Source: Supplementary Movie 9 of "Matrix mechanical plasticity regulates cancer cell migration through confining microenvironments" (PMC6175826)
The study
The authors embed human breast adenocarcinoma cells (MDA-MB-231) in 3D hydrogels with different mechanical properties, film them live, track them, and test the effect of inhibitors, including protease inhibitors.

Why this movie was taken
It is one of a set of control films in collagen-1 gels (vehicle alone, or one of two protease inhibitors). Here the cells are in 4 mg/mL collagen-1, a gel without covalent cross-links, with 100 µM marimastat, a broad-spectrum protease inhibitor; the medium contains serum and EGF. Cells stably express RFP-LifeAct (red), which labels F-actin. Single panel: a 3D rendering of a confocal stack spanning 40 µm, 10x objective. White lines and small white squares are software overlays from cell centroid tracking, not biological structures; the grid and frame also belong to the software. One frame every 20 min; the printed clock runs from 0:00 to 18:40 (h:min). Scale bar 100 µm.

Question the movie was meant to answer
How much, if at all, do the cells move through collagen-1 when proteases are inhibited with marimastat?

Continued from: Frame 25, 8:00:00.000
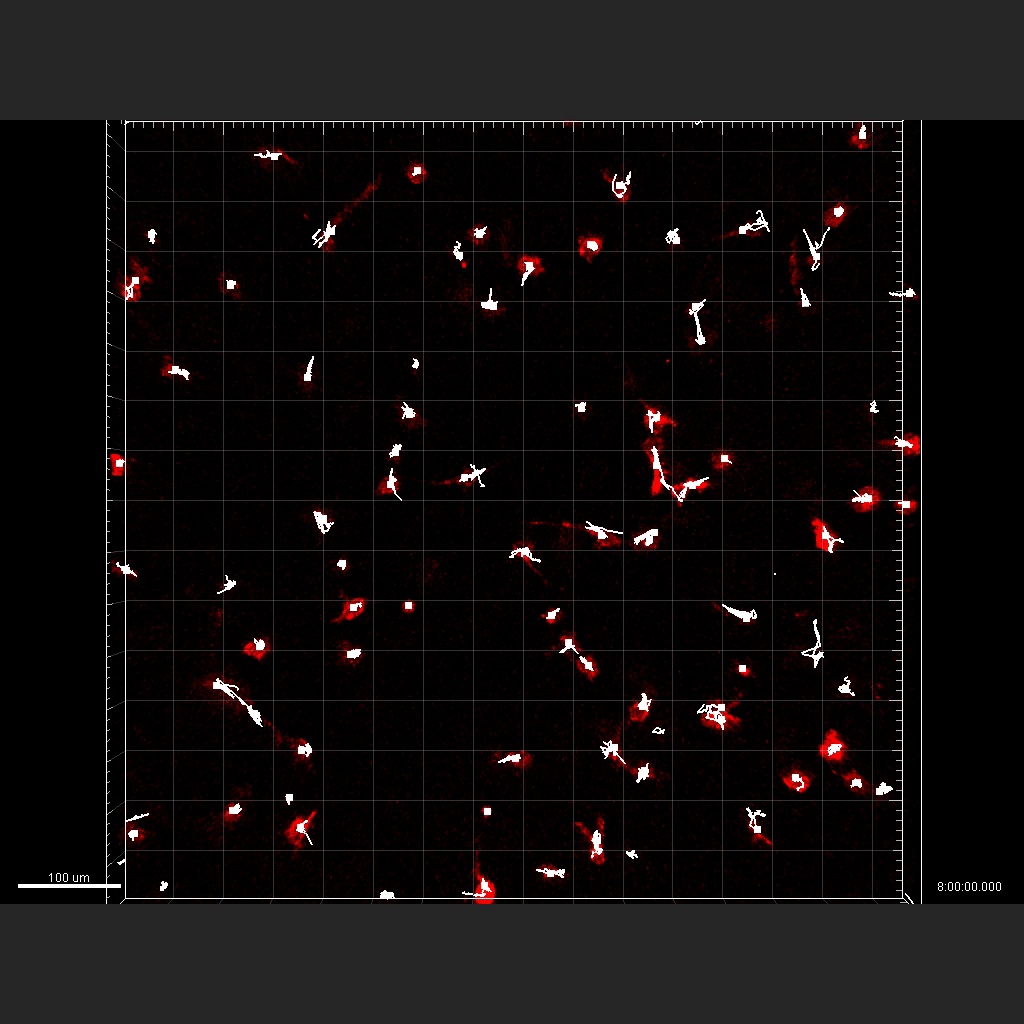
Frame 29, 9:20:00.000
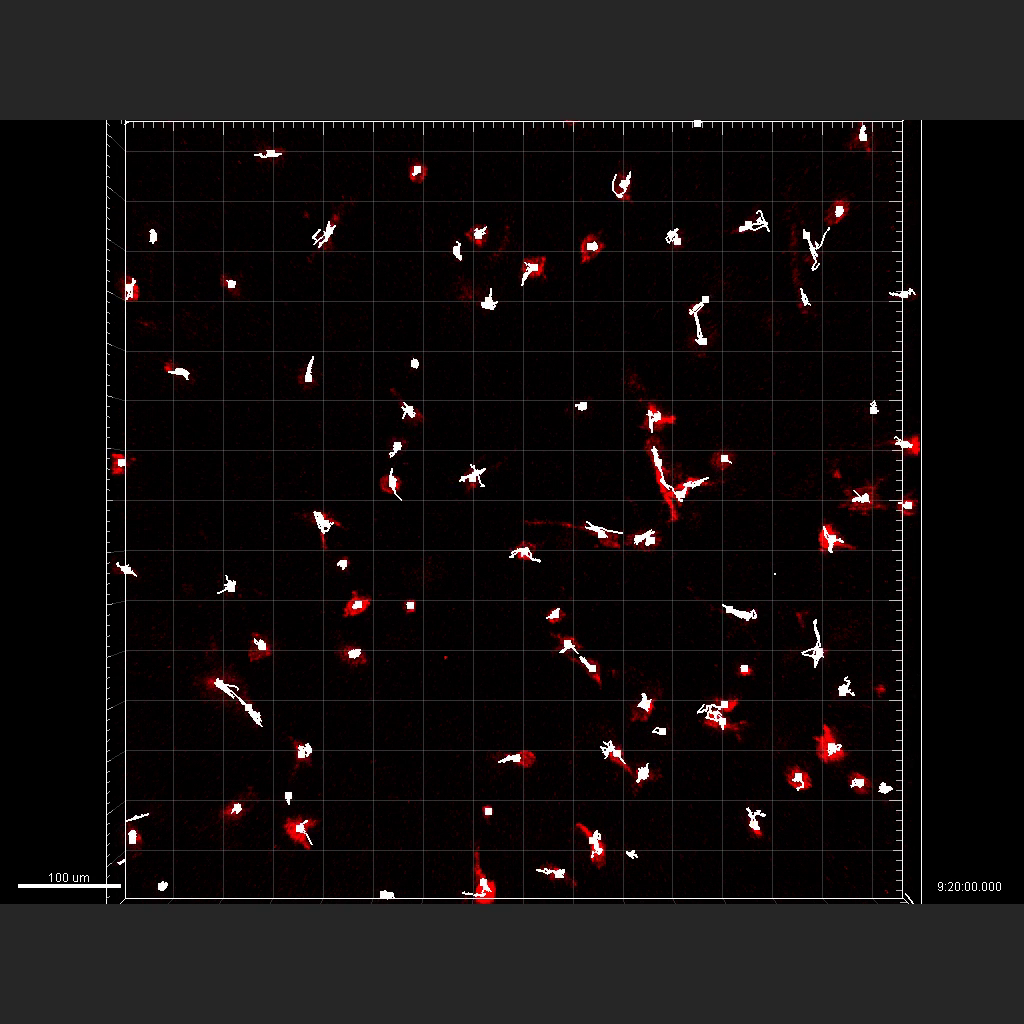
Without MMP activity, the cells can still rebuild protrusions after collapse, so contraction has not exhausted their machinery for extension. In the V-shaped group, the left-arm cell tapers from its lower end past the bend; its tip gains about 25–30 µm, over half in the last 20 min, while its centroid shifts less than about 10 µm. Actin assembly probably drives this, perhaps helped by contraction pushing cytoplasm forward.

Other attempts end quickly. The bright right-hand cell sends a process up by 8:20, pulls it back by 8:40, then makes a small one on the opposite side. A cell at upper left keeps a roughly 70 µm process until 9:00 and loses most of it by 9:20, probably by retraction, though its weak LifeAct could also have faded out. By contrast, the spindle-shaped cell below centre keeps its long, thin process throughout without its body advancing. Cells therefore differ in how long they grip, but neither brief nor lasting protrusion yields clear travel here.

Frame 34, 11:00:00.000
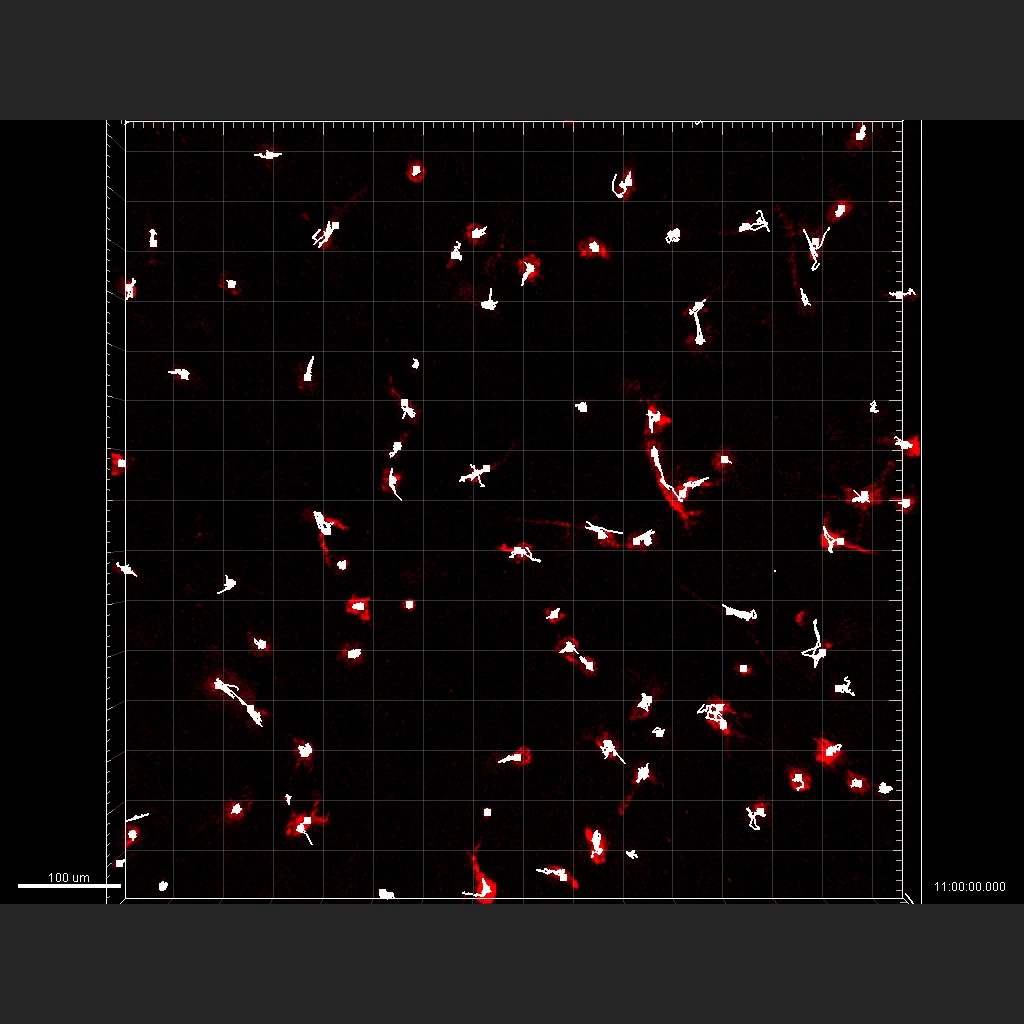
Without MMP activity, the protrusions keep probing and changing direction around nearly fixed bodies. The left-arm cell of the V-shaped group extends its lower tip until about 10:00, pulls back roughly 10–15 µm by 10:40, then regrows by 11:00, angled more to the side. This probably reflects lost grip or a blocked pore at the tip, followed by actin assembly along an easier route, although the pores are unseen.

The bright right-hand cell reinforces its short side process, advancing the tip about 20 µm while its centroid moves less than 10 µm. A lower cell sends out a thin process by 10:00 and keeps it at about 40–45 µm; its centroid shifts toward it briefly, then returns. A left-hand cell maintains two diverging processes, whose competing traction may limit directional movement. Retraction continues too: a cell near the bottom draws its thick lobe into a compact body by 11:00.

The body's return after that brief shift suggests elastic recoil or failed anchorage, so small centroid steps need not mark lasting migration.

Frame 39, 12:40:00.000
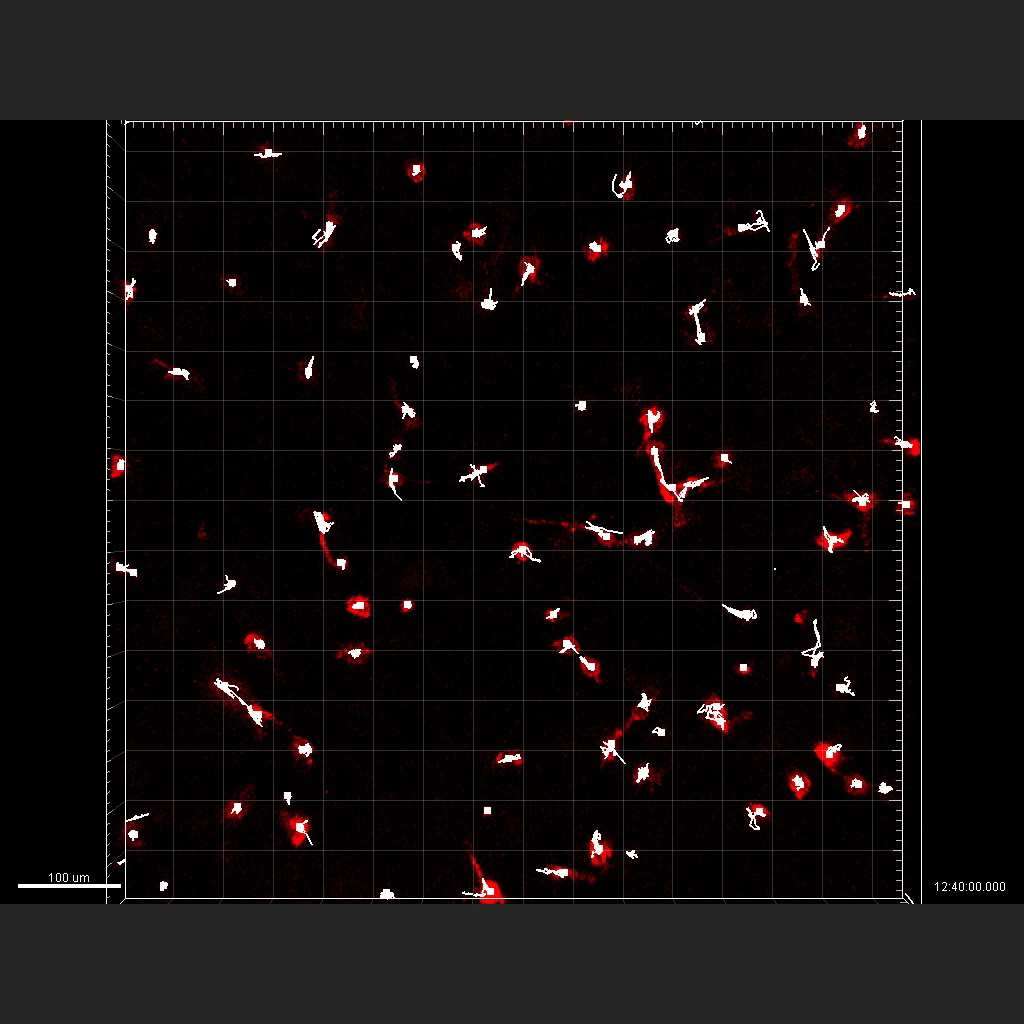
With MMPs inhibited, collapse of the front again ends sustained attempts to advance. In the V-shaped group, the left-arm cell pushes its lower tip roughly 30 µm further by 11:40 and holds it to 12:00, then loses most of that extension by 12:20 while the tracked body shifts only about 10 µm. The bright right-hand cell likewise keeps its side process until 12:00, withdraws it by 12:20 and becomes compact. Build-up slower than collapse would fit grip or fibrils failing under actomyosin tension while the rear stays anchored, although none of these is visible here.

The left-hand cell loses its side arm but keeps its longer downward process, yet its centroid does not follow and even shifts slightly away. This weakens competing traction as the main reason it stalls; a trapped body or weak pulling force remains plausible.

New protrusion continues: at lower left, a cell that had been dim pushes an actin-rich process about 40 µm toward its neighbour, and strands now span two lower cells. Whether they touch is unresolved in this projection.

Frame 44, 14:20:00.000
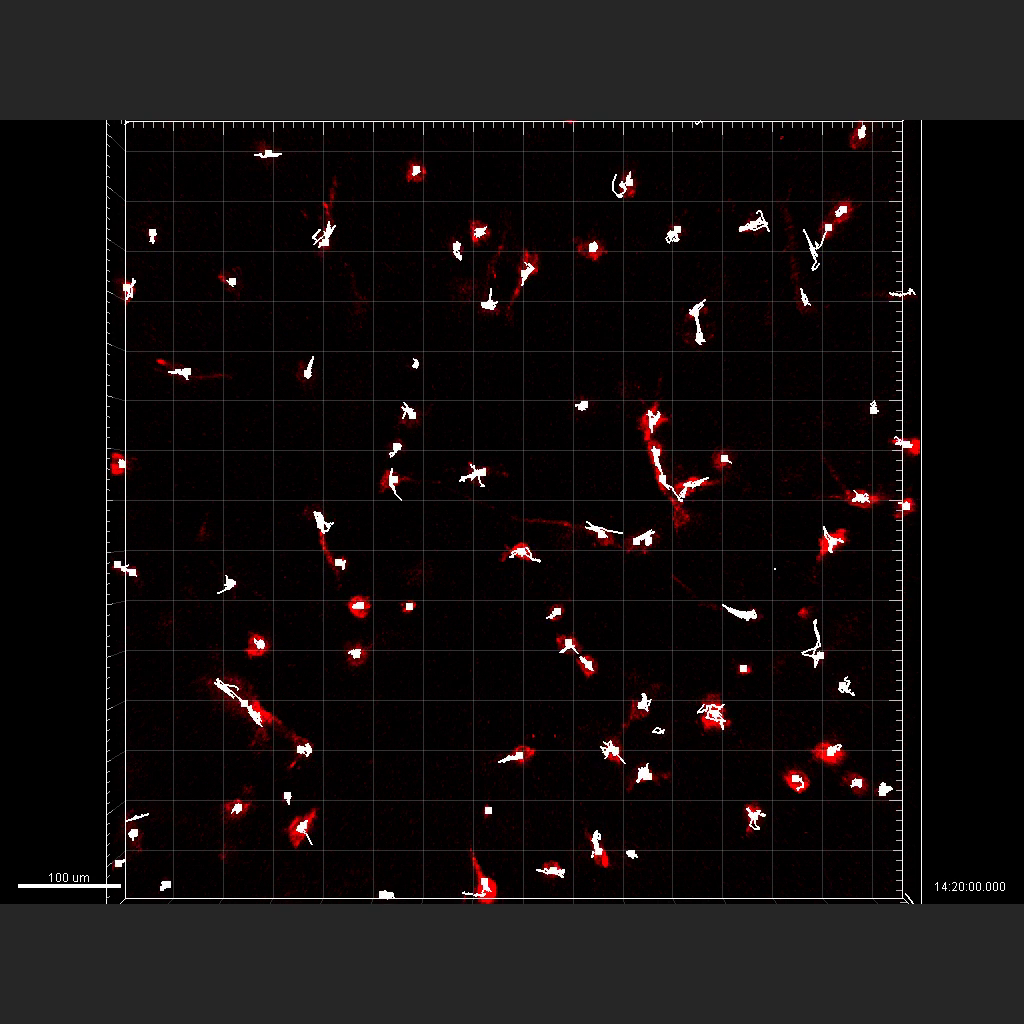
With MMPs inhibited, one cell now builds a lasting, actin-rich bridge through the collagen. The formerly dim cell at lower left thickens the process it began before 12:40 into a shaft that reaches its neighbour by 14:20. LifeAct along the middle of the shaft rises by roughly two thirds while the field as a whole stays equally bright, so F-actin has probably accumulated there. The dim rear of the cell is still in place, so this is extension, not yet travel.

Elsewhere fine processes advance or persist from nearly fixed bodies. A faint upper-right cell, whose process had shrunk to about 65 µm, pushes it out again to about 100 µm, a length it had also reached around 12:00, so it may be reusing an existing path. The spindle-shaped cell below centre holds its main process at about 80 µm, with only a trace of a thinner thread beyond its tip. Another faint cell sends a hair-thin process left. Thin extensions therefore do not seem to require MMPs, though whether a nucleus could follow is unproven.

Other cells redirect rather than advance. At right, one replaces its downward process with lateral extensions, while the bright cell below it, compact at 12:40, protrudes again. A cell near the left edge becomes drawn out at both ends. At lower right, one cell withdraws its side arm by 14:00, and a bottom cell retracts its process.

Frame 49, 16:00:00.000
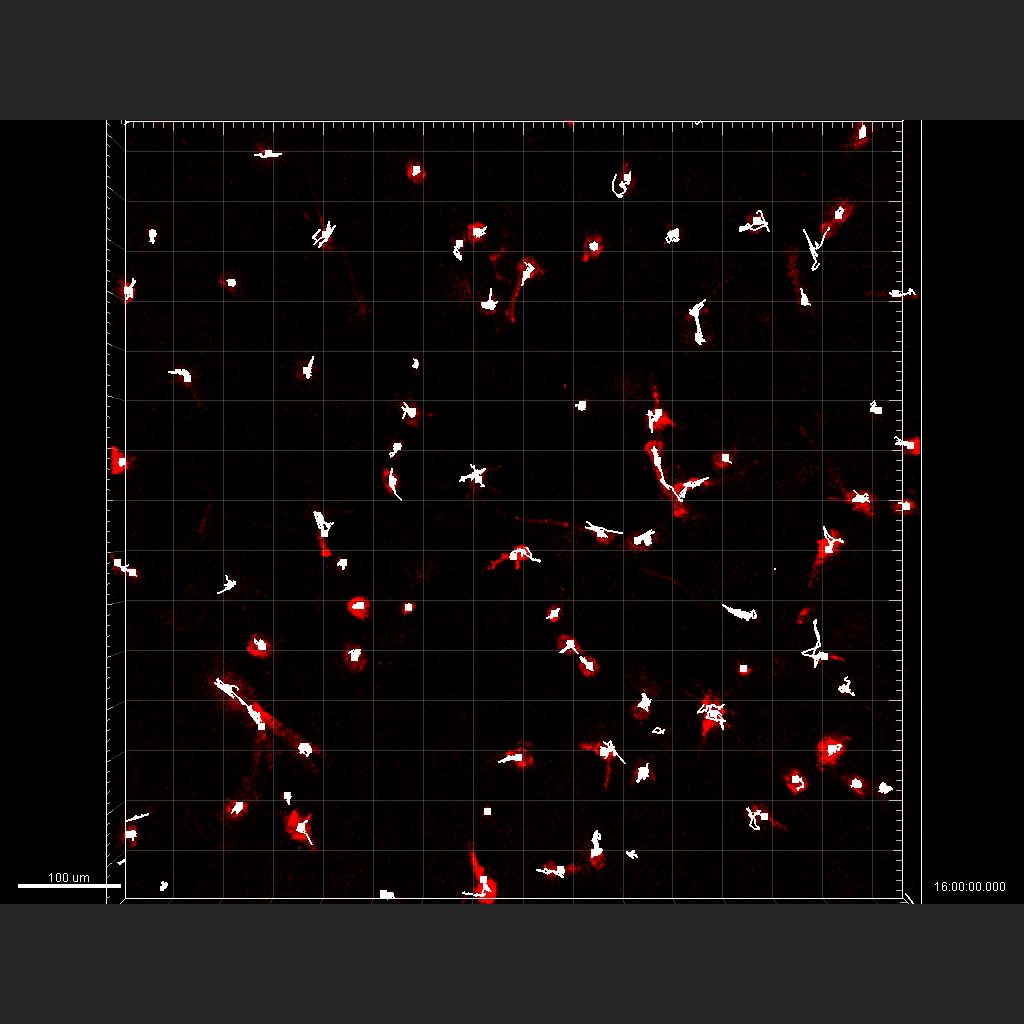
With MMPs inhibited, one cell branches ever further into the gel while other deep processes collapse. The lower-left cell keeps its actin-rich shaft to its neighbour and fans out two or three thin branches from it, the longest reaching roughly 75 µm, toward another cell, by 16:00. Such branching suggests continued actin assembly along several routes, and the shaft's persistence for over 2 h suggests firm hold on the matrix or on the neighbour; neither contact is resolved.

The faint upper-right cell instead pulls in its roughly 100 µm process, leaving a shorter, thicker stub of about half that length by 15:20, while its centroid barely shifts. The left-edge cell that was drawn out at both ends loses most of both extensions by 15:00 and then sends a faint one in a new direction. This fits actomyosin recoil toward an anchored body, although fading could exaggerate the loss in these dim cells.

The cell left of the spindle-shaped one sends out a lobe by 15:00 and keeps it, a lower-central cell adds downward then sideways processes, and the bright right-hand cell lengthens its downward process, with centroid shifts of about 10 µm or less. After 16 h, weak protrusive drive therefore seems an unlikely general explanation for poor migration.

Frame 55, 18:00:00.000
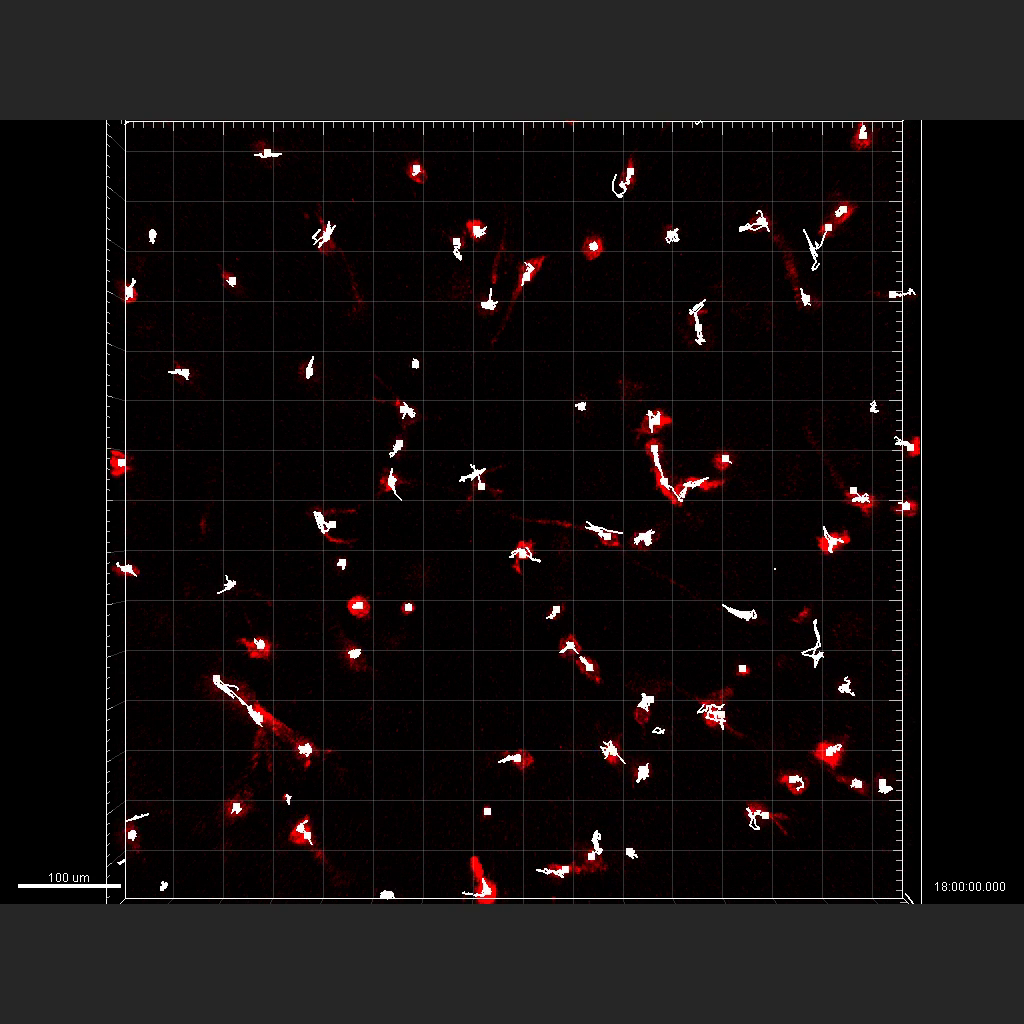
With MMPs inhibited, most cells still cycle through extension and collapse at 18 h around nearly fixed bodies. The bright right-hand cell draws in its roughly 40 µm downward process by 16:40, and the cell left of the spindle-shaped one loses its lobe by 17:00, then makes short ones elsewhere. The lower-central cell keeps its downward process until 16:20, briefly favours a sideways one, then becomes compact. Meanwhile, the right-edge cell's hair-thin process, patchy at 16:00, fills in to roughly 85 µm, an upper-central cell lengthens its lower process by about 30 µm, and the left-hand cell replaces one process with two; centroids shift about 10 µm or less.

The lower-left cell is the likeliest exception. Its shaft and branches persist, while LifeAct falls further at its original position and stays brightest about 55 µm from where it was brightest at 0:00. Cytoplasm and actin may have moved forward, perhaps with the body, but without a nuclear label this cannot be told from a cell stretched in place.

The result is mostly local probing with little net migration. Marimastat need not be the reason: in the vehicle film of the same gel, cells also protrude and retract around nearly fixed bodies, and their tracks are just as short.

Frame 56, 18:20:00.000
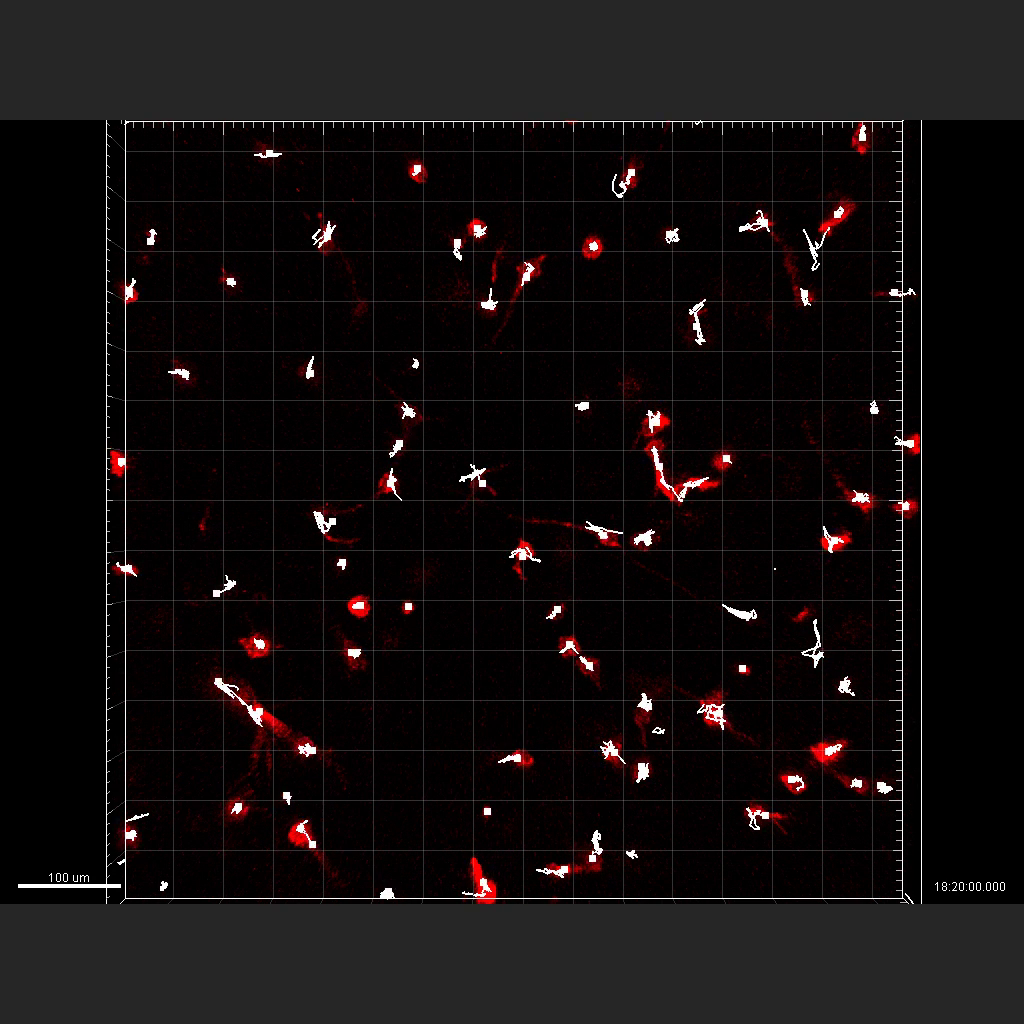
With MMPs inhibited, the cells still start new protrusions late in the film, and again their bodies do not follow. A faint lower-central cell pushes a thin process downward by about 20 µm in 20 min, while its centroid shifts only a few micrometres. The bright lower-right cell changes from compact to drawn out at both ends, probably as actin-driven extension and cortical tension reshape it around an anchored body. Its neighbour to the left pulls in a side lobe without travelling. The spindle-shaped cell's long process and the lower-left cell's actin-rich shaft persist, whereas the right-edge cell's hair-thin process becomes fainter and patchy, which could be partial withdrawal or weak LifeAct.

In the V-shaped group, the left arm keeps its shape while its two tracking markers become one between them. This marker change reflects how the software divides one bright structure, so some apparent centroid steps are weak evidence for movement.

